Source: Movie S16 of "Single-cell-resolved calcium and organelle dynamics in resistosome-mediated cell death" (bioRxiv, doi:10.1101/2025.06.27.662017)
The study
The authors use a copper-inducible system in Nicotiana benthamiana leaves to switch on the plant immune receptor NRC4 at a chosen time. They film living leaf epidermal cells to follow subcellular changes during the hypersensitive cell death this receptor is known to trigger.

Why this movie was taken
It follows plasma membrane lipid. Leaves transiently express the sensor Rpi-blb2, the copper-responsive activator CUP2-p65, NRC4-GFP and the copper-inducible effector AVRblb2, which activates NRC4 through Rpi-blb2. Two days after agroinfiltration, copper was applied and leaf tissue was imaged by confocal microscopy at the cell periphery. Three panels show the same field: left, FM4-64 (magenta), a lipophilic dye labelling plasma membrane lipid; middle, NRC4-GFP (yellow), showing where the receptor is; right, merge. The printed clock (h:min:s) runs from -00:12:01 to 00:15:25, about 6.4 s per frame; zero is a reference point the authors set from the NRC4-GFP signal, not the time of copper addition. Scale bar 5 µm.

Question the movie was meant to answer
How do the distribution and intensity of the membrane lipid label behave over time, compared with NRC4-GFP in the same cell?

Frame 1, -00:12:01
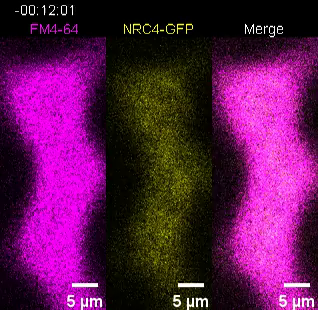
A leaf epidermal cell is poised between making an immune receptor and being killed by it, and at this point NRC4 shows no sign of having gathered at the membrane. The cell presses its plasma membrane against the outer wall, with a thin layer of cytoplasm beneath. Imaged at the periphery, the membrane appears face-on, so FM4-64 fills a broad, lobed sheet rather than a thin outline. The dye inserts into the outer leaflet and can enter by endocytosis, but no separate vesicles are resolved here.

Copper lets CUP2-p65 drive expression of AVRblb2, which Rpi-blb2 senses and relays to the helper NRC4. In other work, activated NRC helpers assemble into oligomeric resistosomes that gather in plasma membrane puncta and are thought to admit calcium, leading to cell death.

NRC4-GFP is now faint and diffuse across much the same area as the dye, without stable puncta; the grain is largely detector noise. That fits a mostly inactive, probably cytosolic pool, although small or sparse oligomers would be missed. FM4-64 is strong and fairly even, so the membrane sheet looks continuous, though near-saturated display could hide subtle differences. The test is whether membrane lipid reorganises along with NRC4 or stays even while the receptor relocates.

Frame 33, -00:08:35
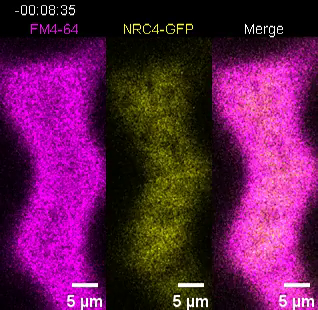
NRC4 is still behaving mainly as a mobile cytosolic pool, not as receptor fixed in the membrane. Its GFP signal has risen modestly and become cloudier, with soft patches several micrometres wide that shift over tens of seconds. One patch built up in the lower lobe from about -10:50, slid along the lobe, was brightest near -9:30 and had spread out by about -9:10. Cytoplasmic streaming probably causes this by changing the thickness of the cytosol under the membrane, with organelles leaving the dim gaps. No stable puncta appear, so resistosome clustering is not yet evident.

The plasma membrane remains a continuous sheet, but FM4-64 has dimmed by nearly a fifth over the middle of the cell and no longer looks near-saturated. The dye does not gather where NRC4 is brighter, so nothing suggests lipid is being drawn together with the receptor. Bleaching or dye internalisation could explain the loss. A slightly deeper focal plane could also both dim the membrane and brighten the cytosol, and the dye footprint does widen slightly. The opposite trends alone therefore do not show that NRC4 is altering the membrane.

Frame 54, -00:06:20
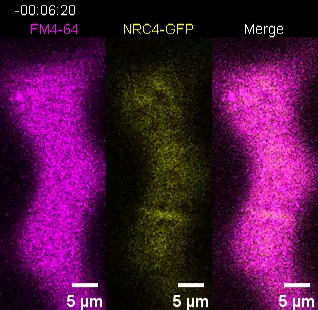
NRC4 still shows no punctate assembly at the plasma membrane and behaves mostly like cytosolic protein, now confined to thinner, more structured layers. Its cloudy signal persisted around dark gaps until about -7:50, then fell within 20 s. FM4-64 softened at the cell margins and its footprint narrowed at the same time, so a focal shift, probably toward the outer wall, explains this better than receptor loss. That strengthens the earlier focus caveat.

From -7:31, NRC4 lies in a transverse band above the lower lobe, and the band becomes sharper by -6:20. Staying put for over a minute, it is probably a cortical cytoplasmic strand or cytosol squeezed beside an organelle. Early membrane enrichment cannot be excluded, but FM4-64 shows no matching band.

The membrane otherwise remains a continuous sheet. A compact FM4-64 spot appears near the upper edge at -7:05, and one lies farther down the upper lobe's margin at -6:20. These may be one or two dye-loaded endosomes, or surface dye aggregates; neither has a matching NRC4 spot.

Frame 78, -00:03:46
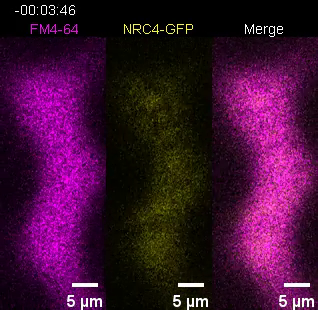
NRC4 is still moving with the cytoplasm and has not been captured by the plasma membrane. The transverse band above the lower lobe was brightest at -5:54 but had dispersed by -5:28. A broader band formed nearby by -4:37 and was gone by -4:11. This turnover favours streaming cytosol or a shifting cortical strand and weakens the idea of early membrane enrichment. No lasting puncta appear, so resistosome clustering remains undetected, though small oligomers could be missed.

FM4-64 stays a continuous sheet without clear matching bands, so the membrane lipid does not visibly follow these NRC4 shifts. Between -4:11 and -3:46, both labels dim and the dye footprint narrows with softer margins. NRC4, which lies deeper, loses about a third of its brightness and the membrane over the middle of the cell less than a tenth, so another outward focus change is more likely than loss of lipid and receptor.

The earlier dye spot is gone by -5:54, and one or more compact spots show at the opposite margin of the upper lobe between about -4:50 and -4:37. Such brief visits suit mobile endosomes better than fixed surface aggregates, but drifting dye or a neighbouring cell's vesicle remains possible, since the last of them lies just beyond this cell's edge.

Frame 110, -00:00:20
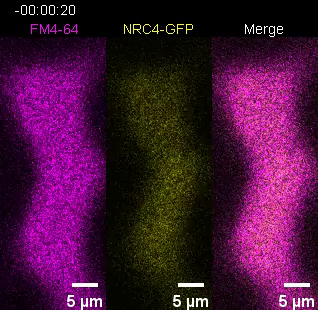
NRC4 makes one more brief cytoplasmic excursion, then settles into its most even and least mobile distribution so far, still without puncta, 20 s before the authors' reference point. A thin oblique NRC4 strand crossed the bulge between the two lobes at -3:13, became a brighter arch by -2:35, and had dispersed into a soft patch by -2:03. That lifetime of about a minute again suits a streaming cortical strand better than receptor anchored in the membrane.

From -1:31 the NRC4 haze loses its bands and dark gaps, and by now it fills much of the dye's footprint. The shifting of the haze over about 25 s falls roughly fivefold between -2:00 and -0:20, to the lowest level yet, although the signal is no dimmer. Streaming has therefore probably slowed sharply under this face of the cell before any NRC4 cluster is resolved. Receptor spreading along the membrane as small, unresolved assemblies could also even out the haze, and the two may occur together.

FM4-64 remains a continuous sheet with no clear counterpart to the arch, so lipid still does not visibly follow NRC4. Its footprint has widened again and its margins have partly sharpened, arguing against lasting membrane loss, but its brightness has not recovered. Compact dye spots hop along the upper margin, some beyond this cell's edge, between -2:22 and -1:37, and none follows by -0:20.

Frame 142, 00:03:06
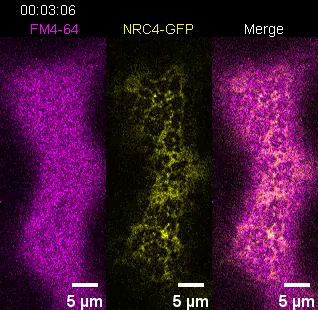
NRC4 abruptly leaves its diffuse state and condenses in two steps beneath the plasma membrane. Puncta appear within the haze from 00:12 and stay put for a minute or more. Thin straight NRC4 filaments join them by about 00:40, one crossing the upper lobe and another running along its far side to the bulge. A mesh then replaces this pattern: it opens in the lower lobe around 02:00-02:15 and reaches the upper lobe by 02:28, and the crossing filament is gone. Haze between the strands falls by about half while the total NRC4 signal stays nearly level, so existing receptor was probably redistributed rather than newly made.

The mesh keeps much of its layout to 03:06, including a bright node in the lower lobe, unlike the earlier streaming bands. Activated NRC4 is probably assembling and being held at the membrane, consistent with resistosome formation. However, the haze had already become nearly still, and the openings, up to about 3 µm across, could be cytosol squeezed around stalled organelles or cortical ER, so GFP alone cannot establish membrane insertion or channel activity.

FM4-64 remains a continuous, slightly dimmer sheet whose own frames show no obvious holes or nodes. At this resolution, NRC4 reorganises without visibly gathering lipid or rupturing the membrane.

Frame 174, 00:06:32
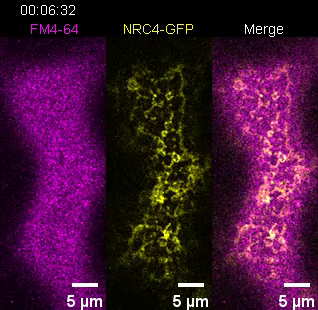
NRC4 now stays locked in its mesh and builds up on it: the main strands, the bright lower-lobe node and the strand along one side of the upper lobe keep their positions for over three minutes, while the brightest structures gain about 40%. The haze between strands has already fallen and now stays level, and total NRC4 under the membrane rises by about a quarter. More receptor may be arriving from deeper cytosol, although slightly sharper margins show that better focus contributes. From about 04:17, several nodes resolve into rings roughly 1-1.5 µm across, clearest by 06:00 in the bulge and upper lobe, and they persist.

This near-stillness fits a cortex whose streaming had already quietened before the mesh formed, as raised cytosolic calcium can cause in other plant cells. A stable layout could therefore reflect stalled cytoplasm as well as receptor held at the membrane. The rings may be NRC4 on or around small organelles, swollen vesicles or ER loops; GFP alone cannot say which.

FM4-64 dims by less than a tenth, perhaps through bleaching, and each frame still shows a continuous sheet. Taken over many frames, it does carry a faint copy of the mesh, at about a fifth of NRC4's contrast. The earlier streaming bands show a similar proportion, so GFP bleed-through or local cytoplasm thickness is more likely than lipid gathering with the receptor.

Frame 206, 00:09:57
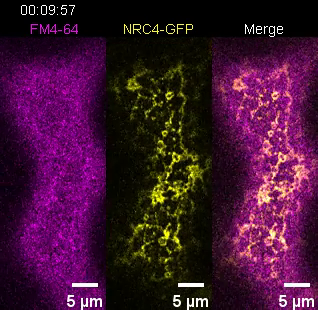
NRC4 stays held in place, and its network changes very little: strands, nodes and rings keep their positions and almost all their length for another three minutes. One link is an exception. In the upper lobe, the strand along the indented side fades to about half between about 07:04 and 08:15, while the mesh as a whole stays as bright or slightly brighter. Because the fading is local, a focus change across the whole cell does not explain it easily; that edge may have lifted out of the plane, or receptor may have left the strand. The larger rings in the upper lobe, bulge and lower lobe barely move, and structures at the lower tip stay where they were. Receptor is therefore probably bound to persistent structures; without an ER or organelle marker their identity remains a guess. The continuing stillness supports arrested streaming.

FM4-64 keeps dimming across the whole sheet, by about a tenth, and looks slightly mottled by 09:57. Part of the mottling is the same faint copy of the NRC4 mesh, at an unchanged proportion of NRC4's contrast, so it gives no sign that lipid is increasingly gathering there. Because NRC4 stays bright and the membrane margins are at their sharpest since zero, bleaching or real dye loss is more likely than loss of focus. No visible tear or gap opens in the sheet.

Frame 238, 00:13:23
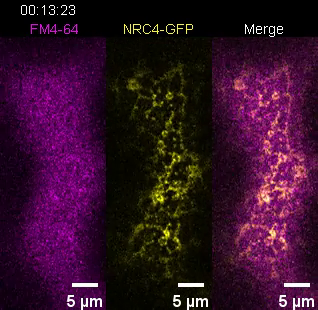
NRC4 remains immobilised, and the cell shows no new phase of reorganisation. The rings in the upper lobe and bulge, the bright lower-lobe node and the arc beside it keep their positions for another three and a half minutes. That makes more than ten minutes of near-fixed layout, which fits a cortex whose streaming has stopped and receptor held on stable structures.

The signal does weaken. NRC4 drops by about a quarter between 10:17 and 10:36, partly recovers around 12:13, then dims again. FM4-64 steps down by about a tenth at the same moment and its margins begin to soften, so a focus shift probably explains much of the fall, with bleaching added. The strand along the upper lobe is dimmer but still continuous toward the bulge, and the structures at the lower tip dim in step with the rest. Nothing here shows that NRC4 is being lost or that its network is fragmenting.

FM4-64 fades further by 13:23 as a continuous sheet, still with only the faint copy of the NRC4 mesh. The outer margins soften most, as when the cortex lies slightly below the imaged plane. With both labels falling, focus drift becomes a more plausible contributor than it was in the last few minutes. The membrane still shows no visible rupture.

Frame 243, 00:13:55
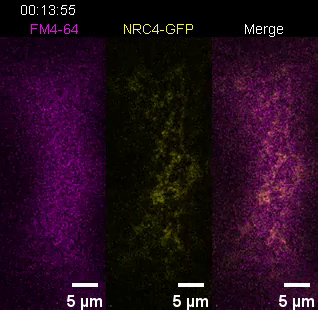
The cell's cortex now appears to be slipping out of the imaged plane, rather than NRC4 dissolving its assemblies. NRC4 is still crisp at 13:30, softens from 13:36, and by 13:55 its rings and the lower-lobe arc have blurred into faint patches. Yet the outline of the network in the bulge and the patches marking the lower-lobe node stay where they were, so receptor has not visibly dispersed or streamed away.

FM4-64 fades over the same half minute, most steeply at the end, and the membrane sheet loses its lobed margins to become a narrower, diffuse band. Bleaching alone would dim both labels without blurring them, so a change in depth is more likely. That could be stage or tissue drift, or the cell surface sinking as a dying cell loses turgor; one plane cannot separate these. Real membrane breakdown is also possible, but no tear, detachment or lipid clustering is visible.

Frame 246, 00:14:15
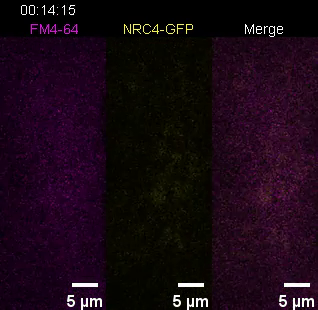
The cell's cortex continues to leave the imaged plane, now almost completely, with NRC4 and membrane dye going together. NRC4 fades at every step over these 20 s, and its network is reduced to faint smudges. The last of these still mark the lower-lobe node, the bulge and the lower tip, so the receptor is not seen streaming away or regrouping. FM4-64 falls in parallel to a weak, nearly even haze without lobed margins.

Fading in place with progressive blur strengthens the case for movement in depth. A shift of only a micrometre or two could do this in a confocal section, whether from tissue drift or from a dying cell losing turgor and sinking. Cytosol acidified by vacuole rupture could quench GFP, but would not readily explain the matching dye loss. Membrane breakdown could affect both labels, yet no tear, retracting edge or lipid clustering appears. The near-disappearance therefore cannot time the cell's death or show that membrane lipid was lost.

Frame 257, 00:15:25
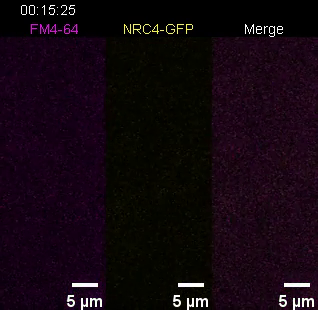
The cell's cortex has now left the imaged plane, or lost its label, completely, and it does not return. NRC4 lingers as a faint smudge at the lower-lobe node at 14:28, is barely detectable at 14:40, and is gone by about 14:47. FM4-64 flattens to a featureless background over nearly the same steps, and both stay there through 15:25.

Earlier joint dips, which were much shallower, left the cortex visible and its margins sharpened again over minutes, although brightness never fully returned; this one is total. A lasting displacement fits best. A dying cell losing turgor and pulling away from the outer wall would do it, and another cell in the same study also loses its membrane-protein and NRC4 signals together several minutes after its NRC4 clusters form. Tissue drift remains open: the dye haze beyond this cell's upper edge vanishes too, as it would if a wider piece of the leaf surface moved. Late membrane breakdown is also possible, since nothing is left in view to show whether the sheet is intact.

Over the whole movie, NRC4 switched within minutes from mobile haze to puncta and filaments and then to a fixed network, while FM4-64 dimmed gradually as a continuous sheet. The lipid label carried only a faint copy of the mesh, probably bleed-through, so it did not detectably cluster with the receptor; bleaching and focus leave the cause of its dimming open.

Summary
Copper induces AVRblb2, which Rpi-blb2 senses and relays to the helper receptor NRC4. In other work, activated NRC helpers form resistosomes in plasma membrane puncta [PMC9975940], thought to admit calcium and kill the cell. Here, from -12:01 to about -1:30, NRC4 formed a diffuse haze whose bands came and went within about a minute, as expected of streaming cytosol. The haze then evened out and became nearly still before any cluster was resolved. Stationary puncta appeared from 00:12, thin filaments joined them by about 00:40, and between about 02:00 and 02:34 a mesh replaced both, opening in the lower lobe first. The mesh held its layout for more than ten minutes. Haze between strands fell by about half as it formed, NRC4 then built up on the strands, and rings of 1-1.5 µm resolved from about 04:17; only one link clearly faded. FM4-64 stayed a continuous sheet and dimmed overall. From 13:36 both labels blurred and faded in place, and were gone by about 14:47. Probably the cortex left the imaged plane, through turgor loss or drift; membrane breakdown remains possible.

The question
The movie answers this partly. Distribution is fairly clear: NRC4 changed from haze (-12:01, -03:46) to a fixed mesh with rings (06:32, 13:23), while FM4-64 remained a broad sheet. Taken over many frames, FM4-64 carries a faint copy of the mesh at about a fifth of NRC4's contrast. That proportion stays constant and resembles the one in the earlier streaming bands, so it is probably GFP bleed-through or cytoplasm thickness. Membrane lipid therefore did not detectably cluster with NRC4, or visibly rupture, before about 13:30, but weak enrichment cannot be excluded.

Intensity over the middle of the cell is clearer in course than in cause. FM4-64 fell by about 60% from the start to 13:13, with no abrupt change as the mesh formed. NRC4 rose by roughly 30% between about 01:15 and 05:30 as the mesh consolidated, partly perhaps through better focus. Bleaching, internalisation, focus and real dye loss are not separated. The joint disappearance (15:25) cannot show whether membrane was lost.

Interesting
1. NRC4 rings persisted for minutes. They could be receptor on vesicles or small organelles, or ER loops. The rings are clear, but their identity is a guess. In another cell of the study, the ER had broken into vesicle-like dots within about three minutes of zero, which makes an intact ER network less likely as the scaffold. Co-imaging ER, tonoplast and organelle markers, with an NRC4 mutant unable to reach membranes, would test this.

2. The haze quietened about one and a half minutes before zero, so slowing of the cytoplasm probably preceded the puncta and the mesh. Calcium influx through assemblies too small to see could stop streaming first, and stalled cytoplasm could then shape the mesh. I am moderately confident in the order, not its cause. Tracking Golgi or mitochondria alongside a calcium sensor and actin marker, with a calcium-channel blocker or a channel-dead NRC4, would separate these.

3. Both labels vanished together within about 70 s, NRC4 losing focus in place and slightly ahead of the dye, as in earlier outward focus shifts. Another cell in the study also lost both its labels together after NRC4 clustering, which favours collapse, but the dye haze beyond this cell's edge vanished too, which keeps drift open. Confidence in any one is low. Fast z-stacks with a wall stain, a vacuole marker and a cell-impermeant death dye would distinguish them.

